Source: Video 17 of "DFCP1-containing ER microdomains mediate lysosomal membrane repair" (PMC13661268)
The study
The authors damage lysosomes in cultured human cells, mainly with LLOMe, a compound that rapidly and specifically damages lysosome membranes. They film fluorescent proteins to ask how the endoplasmic reticulum (ER) and the PI3P-binding ATPase DFCP1 relate to damage and repair.

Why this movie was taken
It tests a mutant, DFCP1ΔER, which lacks the ER-targeting domain. It is stably expressed with a green fluorescent tag (mEGFP in the paper's constructs) in U2OS cells whose own DFCP1 is knocked out. Cells were pre-treated for 30 min with thapsigargin, which raises cytosolic calcium by blocking the ER calcium pump, and/or given LLOMe. Two fields are shown side by side in inverted grey (darker means more DFCP1ΔER signal); which treatment each panel shows cannot be told from the frames available. The left panel is black by the last frame. One image every 20 s, DeltaVision OMX V4 microscope; clock 00:00 to 30:00 (min:s). Scale bar 5 µm.

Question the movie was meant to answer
How is DFCP1 without its ER-targeting domain distributed in cells given thapsigargin and/or LLOMe, and does this change over time?

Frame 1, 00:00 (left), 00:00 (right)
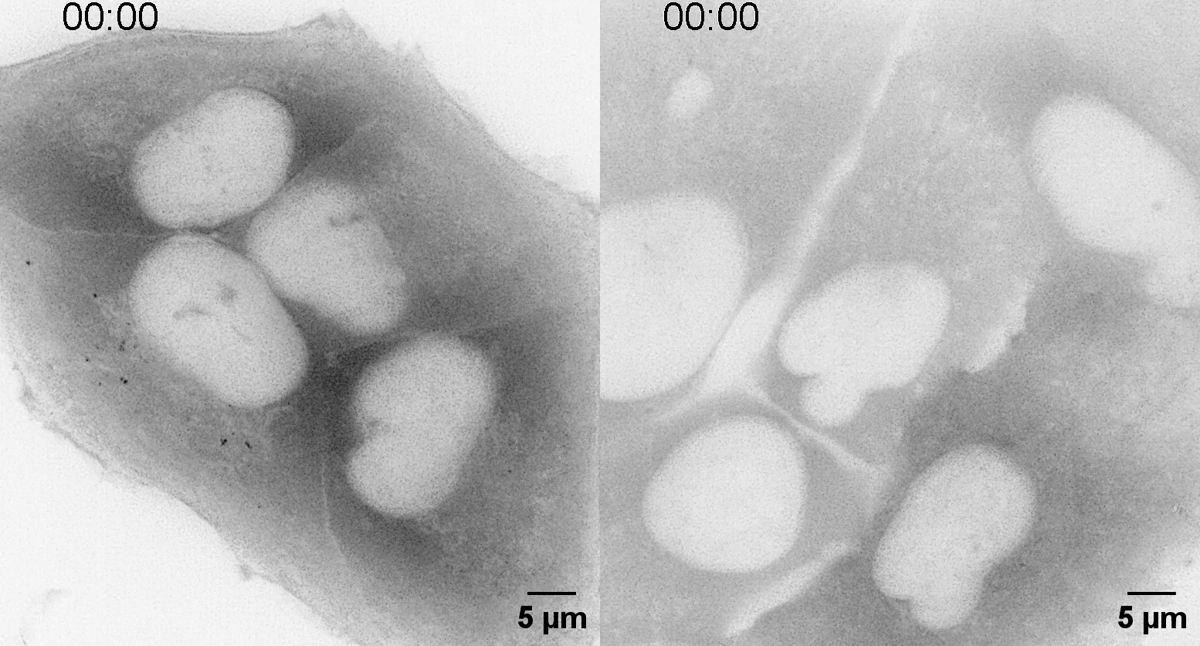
DFCP1 is an ATPase that normally sits on the ER, where its targeting domain holds it, and its paired FYVE domains bind PI3P. In other work the two together bring it to omegasomes, the ER sites where autophagosomes form (PMC10329651). Here the U2OS cells lack their own DFCP1 and make only DFCP1ΔER, so any membrane recruitment must occur without that ER anchor. The experiment challenges them with LLOMe, which damages lysosome membranes, and/or with thapsigargin, which leaks ER calcium into the cytosol, and asks whether the mutant still gathers on membranes.

At time zero, DFCP1ΔER is mostly soluble: it fills the cytoplasm as a smooth haze with no ER network, and is largely kept out of the nuclei, as expected for a protein too big to diffuse freely through nuclear pores. The faint patches within some nuclei are probably cytoplasm in folds of the nuclear envelope.

In the left field, one cell already has about a dozen submicrometre puncta, some paired, beside its nucleus. They may be PI3P-bearing endosomes, damaged lysosomes or protein aggregates; a single frame cannot separate these. The right-hand cells show no clear puncta. Thapsigargin pre-treatment, where given, has already acted, so this need not be a resting state.

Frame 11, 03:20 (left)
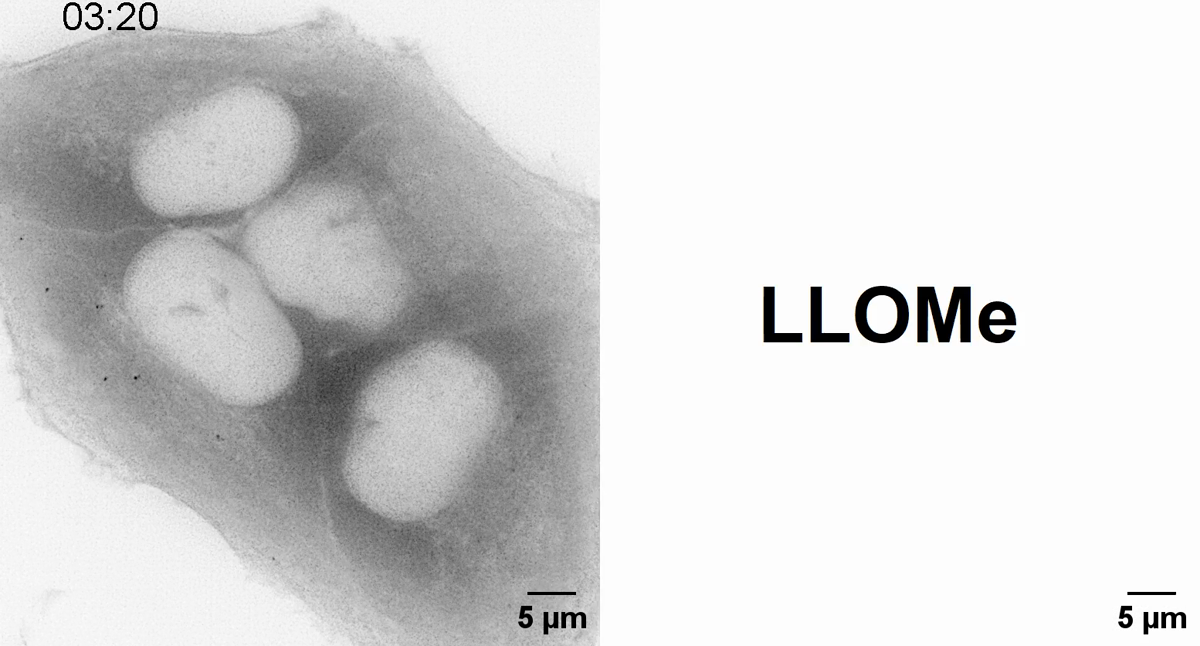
The label card places LLOMe addition in the right-hand field at about this point, so the right-hand cells seen so far were not yet exposed to it and serve as that field's pre-LLOMe baseline. Whether they were also given thapsigargin is still unknown.

Until the card, those cells keep DFCP1ΔER soluble, with no clear puncta. The darkest cell gains a faint, streaky texture around its nucleus by 02:40. This is probably cytosol threading between organelles that exclude the protein, and since nuclear outlines change too, a focus shift could explain it. It is not evidence of ER binding.

In the left-hand field, DFCP1ΔER also stays mostly diffuse. One cell still carries only a handful of puncta, now more scattered. Their changed positions suggest mobile structures, favouring small vesicles such as PI3P-bearing endosomes over fixed deposits, though small aggregates can also move. Without an obvious rise in number, there is no sign of widespread membrane recruitment over these three minutes.

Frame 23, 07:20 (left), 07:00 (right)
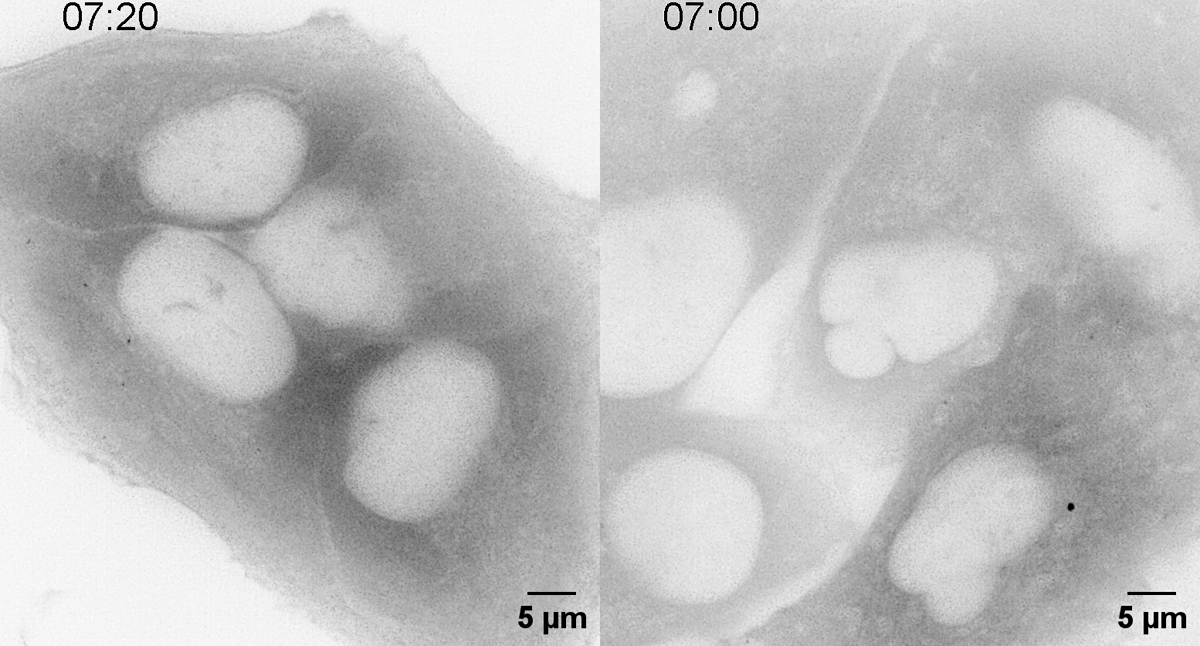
Within the first minute after LLOMe reached the right-hand cells, they contract, while DFCP1ΔER stays overwhelmingly cytosolic. Between 03:40 and 04:00 neighbouring cells suddenly pull apart, and the bare space among them grows from a slit to more than 100 µm². It peaks near 05:00, then about half is lost by 07:00 as thin cell margins spread back. The timing suggests that the addition triggered this, perhaps through calcium-driven contraction, though the medium exchange itself could also do it.

In other work, LLOMe empties lysosomes of acid within a minute (PMC7224388), so broad recruitment to them should give dozens of puncta per cell. Instead, the most strongly expressing cell gains one prominent punctum beside its nucleus. It appears in the same 20 s as the contraction, already dense, then stays nearly in place and grows to about 0.8 µm. It could be a PI3P-rich endosome, a damaged lysosome or an aggregate, and cell movement may have carried it into focus. A few fainter spots nearby do not persist.

Small pale areas also become clearer in the cytoplasm. They are probably organelles excluding the soluble protein, perhaps swollen lysosomes or endosomes, and lack dark rims, so DFCP1ΔER is not visibly coating them.

In the left-hand field the protein stays diffuse and the few puncta become fewer and fainter. Bleaching, which dims the cytoplasm too, and focus may explain part of this.

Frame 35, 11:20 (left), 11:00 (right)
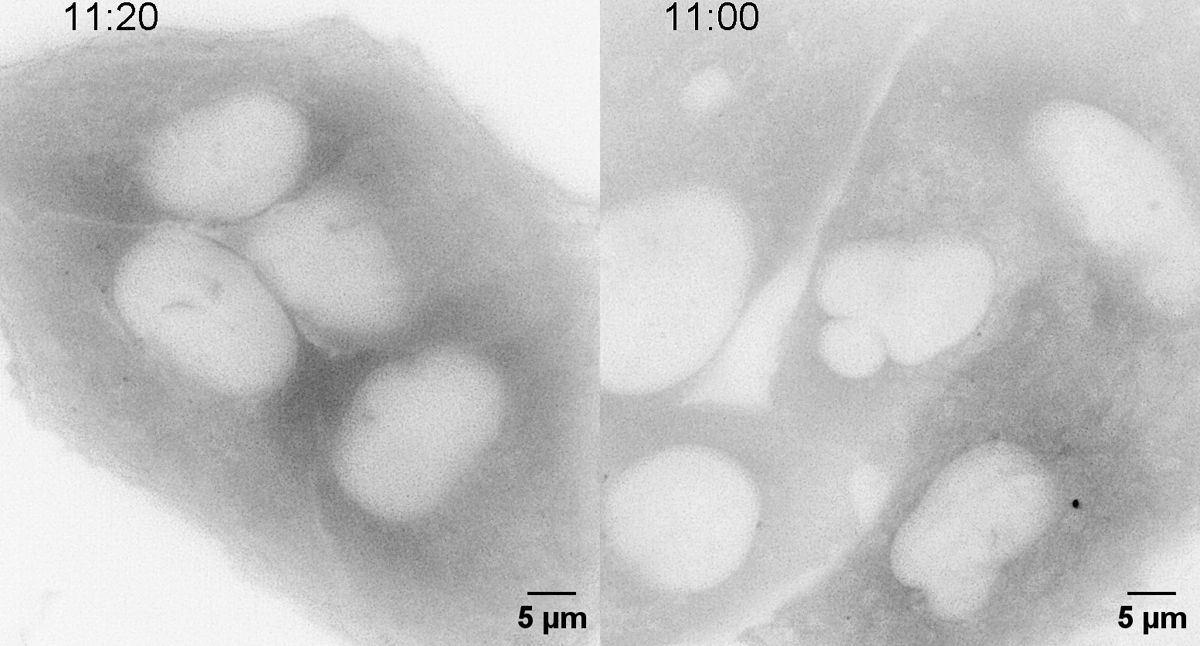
About eight minutes after LLOMe reached the right-hand cells, DFCP1ΔER still has not moved onto membranes in any general way. It remains a cytosolic haze. The strongly expressing cell keeps its single prominent punctum, which shifts only slightly beside the nucleus, slowly enlarges to roughly 0.9 µm and gains no lasting cluster around it. A few very faint specks in neighbouring areas are too sparse to count as a wave of recruitment. Such a stable, solitary spot now looks somewhat more like a growing aggregate than a response of many damaged lysosomes, though one long-lived PI3P-rich compartment remains possible.

The cells continue to recover from their early contraction: thin margins thicken across the bare space, leaving a small, sharply outlined pale patch between two cells as the remnant not yet covered. The contraction was therefore largely reversible, which argues against wholesale cell collapse. The pale organelles persist in the cytoplasm without dark rims, so the protein is still excluded rather than coating them.

In the left-hand cells the prominent puncta are gone by 11:20, leaving a few faint specks beside the nucleus. Nuclear edges also blur and the cytoplasm keeps bleaching, so part of the loss is probably optical, but no new recruitment appears.

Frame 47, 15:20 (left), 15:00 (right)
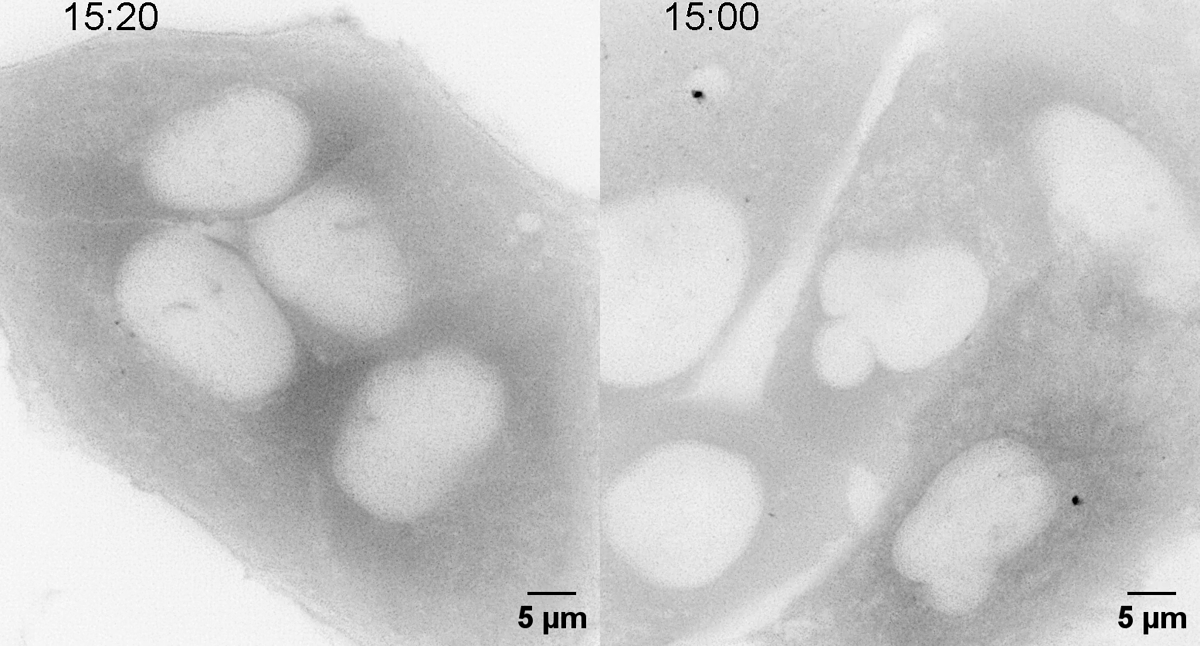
About 11 to 12 minutes after LLOMe reached the right-hand cells, DFCP1ΔER concentrates at a second site, in a different cell, but is otherwise still cytosolic. A compact punctum, absent at 14:00, appears at 14:20 on the rim of a pale body about 4.5 µm across that has been there since the start, is much denser 20 s later and covers about 1.4 µm² by 15:00. The pale body may be a vacuole or a micronucleus, both of which would exclude the protein. Accumulation spreading in place fits the FYVE domains loading onto a PI3P-rich membrane, or protein entering a damaged compartment, better than a structure drifting into focus; an aggregate nucleating there would look the same. The older punctum stays put, and a few faint specks shift along the lobed nucleus, probably small vesicles. One prominent spot per cell is still far short of broad lysosomal recruitment.

In the left-hand field, an irregular pale compartment comes into view near the cell edge from about 13:00, then rounds up to roughly 2.5 µm and moves inward by 15:20, probably a macropinosome. It lacks a dark rim, so DFCP1ΔER does not visibly coat it. A few tiny faint specks remain beside one nucleus.

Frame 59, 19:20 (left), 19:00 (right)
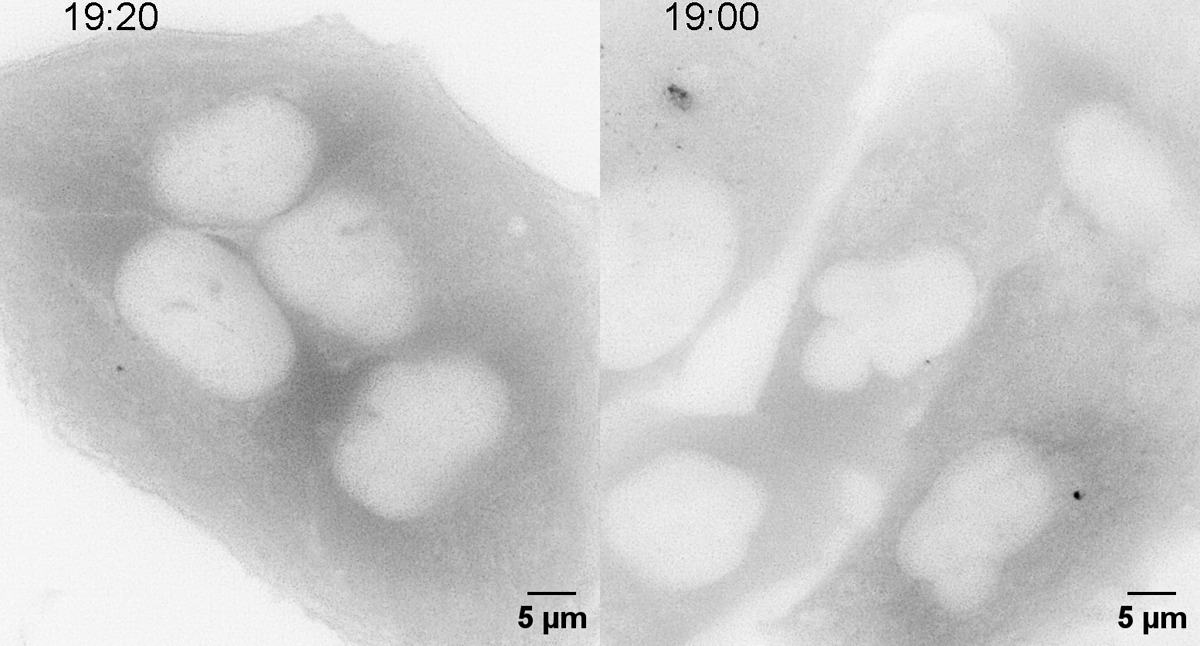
Between about 12 and 16 minutes after LLOMe, DFCP1ΔER builds up a local patch in one right-hand cell, while the rest of the protein stays cytosolic. The punctum on the rim of the pale body becomes two dense spots with a softer patch beside them, and the whole spreads from about 1.4 to 6 µm² by 18:40 and keeps that extent at 19:00. The pale body shrinks and greys as the patch grows, while the cell's main nucleus keeps most of its contrast. This suggests protein loading onto, or into, that one compartment or membranes crowding against it, which fits a single rigid aggregate less well. The spots dim at 19:00, but nearby nuclear edges soften in the same frame, so this is probably defocus. Faint specks are scattered nearby, and one persists beside the lobed nucleus from 16:20; together they suggest weak, patchy recruitment, still far from broad lysosomal coating. The older punctum is little changed.

The cell with the lobed nucleus pulls one margin back between 16:20 and 16:40, and by 19:00 the space on its other side also begins to reopen. LLOMe stress could drive this, as could ordinary motility.

In the left-hand cells, DFCP1ΔER remains diffuse, with one tiny speck becoming slightly clearer and no wider recruitment.

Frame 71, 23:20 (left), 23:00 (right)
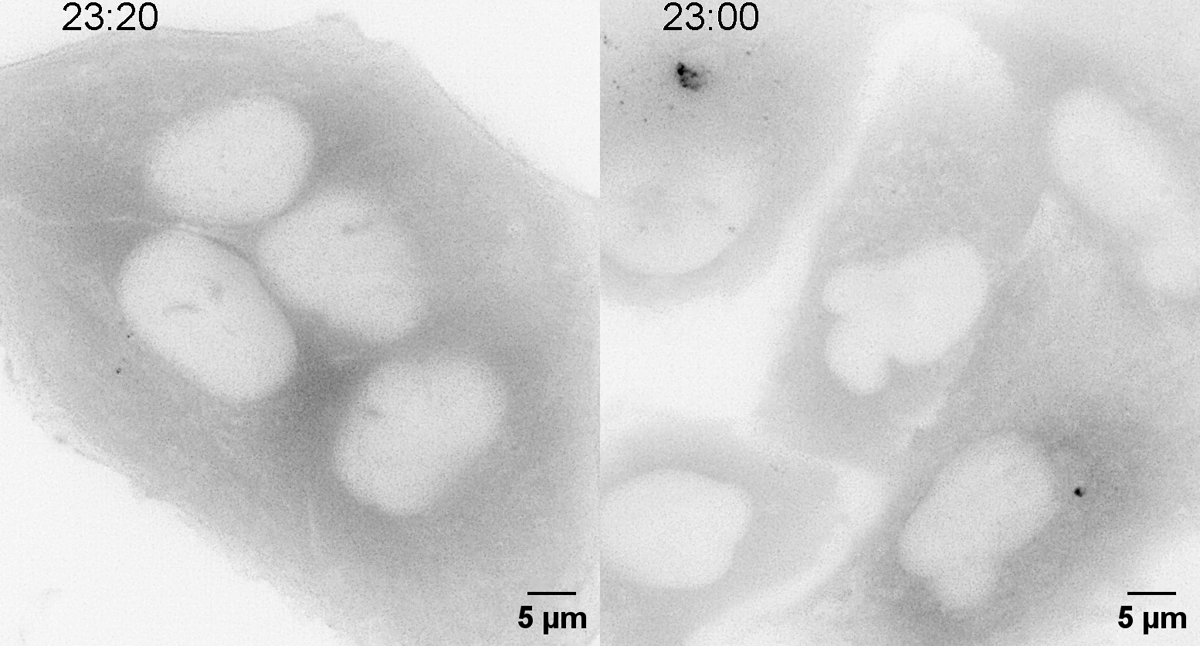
Between about 16 and 20 minutes after LLOMe, DFCP1ΔER concentrates further at the existing patch in one right-hand cell, rather than spreading to many sites. The patch is sharp again at 19:20 and roughly doubles, from about 6 to 12 µm², as several tightly packed dense puncta stand out from a softer background, with scattered specks nearby. This fits PI3P-bearing membranes gathering and loading protein through the FYVE domains without the ER anchor, though clumping aggregates could look similar.

The same cell pulls back its margin, quickly until about 20:20 and then more slowly, and its nucleus shifts with it. The pale body beside the patch is lost from view at 19:40 to 20:00, just as the cell moves, so it may have filled, collapsed or simply left focus. The cytoplasm darkens around the patch, probably because the retracting cell thickens; part of the patch's gain may therefore come from packing or a focus change, but it keeps growing after the margin slows.

Elsewhere DFCP1ΔER stays cytosolic: the older solitary punctum remains, and only a few specks come and go near the lobed nucleus. The left-hand cells keep one or two tiny specks, with no wider recruitment.

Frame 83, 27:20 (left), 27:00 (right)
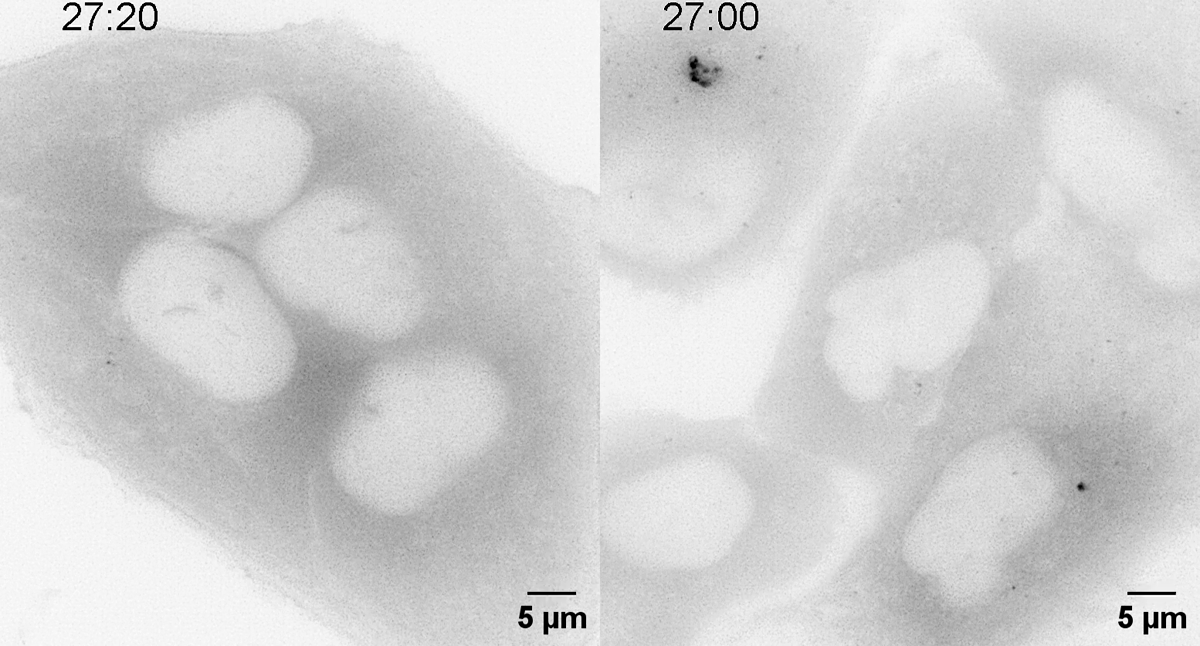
Between about 20 and 24 minutes after LLOMe, DFCP1ΔER keeps accumulating at the one established patch in the right-hand field, while most of the protein remains cytosolic. The patch grows more slowly, from about 12 to 15 µm², although the cells are bleaching. By about 25:00 its dense puncta are arranged around a softer, paler centre, and they stay that way to 27:00. This supports separate bodies or beads of membrane, such as PI3P-bearing vesicles crowded together or grouped around a larger organelle, over a single solid aggregate. Several small aggregates could look the same.

Weak recruitment may also be starting in the cell with the lobed nucleus: a tiny punctum near the nuclear cleft is visible by about 24:20 and has faint neighbours by 27:00. Sparse specks also surround the older punctum, which stays in place, so the response remains local and uneven between cells.

The earlier retraction has largely stopped, as the gap between cells now barely changes. In the left-hand cells, DFCP1ΔER stays diffuse with one or two tiny specks.

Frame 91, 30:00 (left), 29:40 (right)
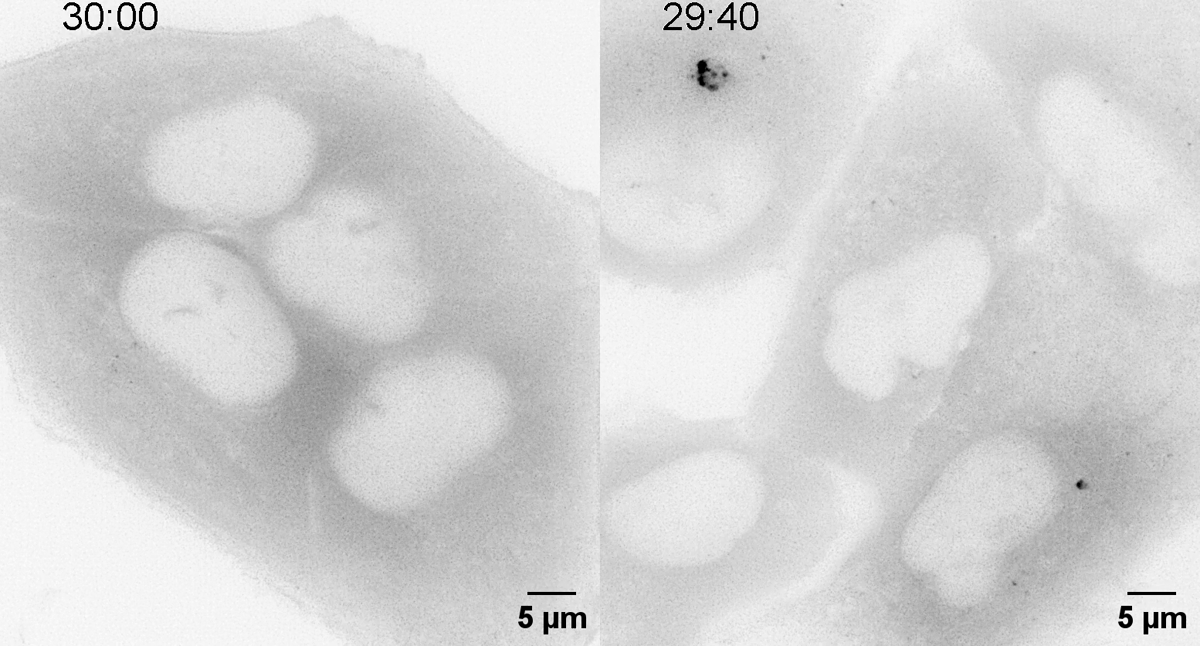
By about 26 minutes after LLOMe, DFCP1ΔER is still mainly cytosolic in the right-hand cells, and its strongest concentration remains the one established patch. The patch has stopped enlarging, at about 15 µm² or 4 µm across, and its puncta rearrange within it: a few very dense ones gather on one side, with smaller ones arcing around a paler centre. This again suggests PI3P-bearing vesicles jostling around a larger body, though small aggregates could do the same. The older solitary punctum barely moves.

The possible recruitment near the nuclear cleft did not build: those specks wax and wane and are still faint at 29:40. In the same cell, small pale organelles stand out more above the nucleus, with sparse, shifting specks among them. These may be swollen endolysosomes with brief local recruitment, but a focus change could also reveal them, and none gains a continuous rim. Faint specks are somewhat commoner across this field than before LLOMe, roughly 15 against one to three.

The left-hand cells stay diffuse and keep a few very faint specks beside one nucleus. Without its ER-targeting domain, DFCP1 can thus concentrate locally, but shows no widespread recruitment here.

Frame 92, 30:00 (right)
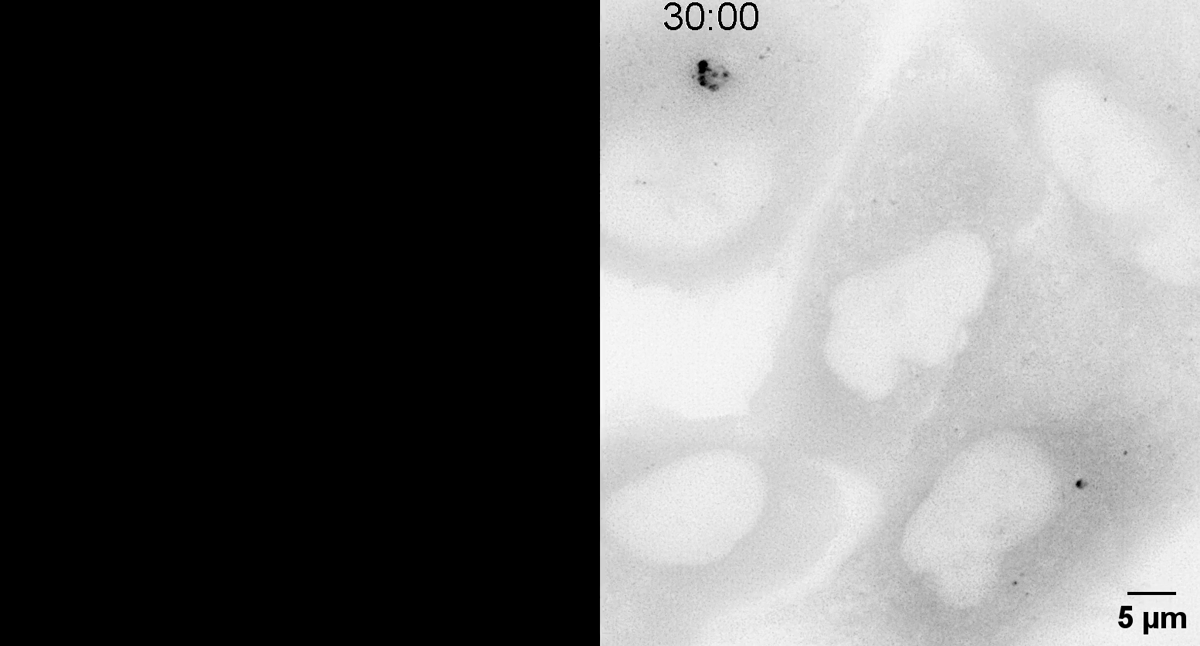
In the last 20 s of the right-hand record, about 26 to 27 minutes after LLOMe, DFCP1ΔER does not redistribute. It stays mainly cytosolic, the established patch keeps its dense puncta and smaller neighbours, and the older solitary punctum holds its place. A few faint specks differ from the previous frame, near that punctum and among the pale organelles above the lobed nucleus. They are probably small mobile vesicles crossing the focal plane or binding briefly, and are too sparse to count as a late wave of recruitment.

The left-hand recording has simply ended, so its blackness is not loss of protein.

The mutant's response thus ends local and uneven between cells. PI3P binding could explain the few sites, but without PI3P or lysosome markers, aggregates remain possible.

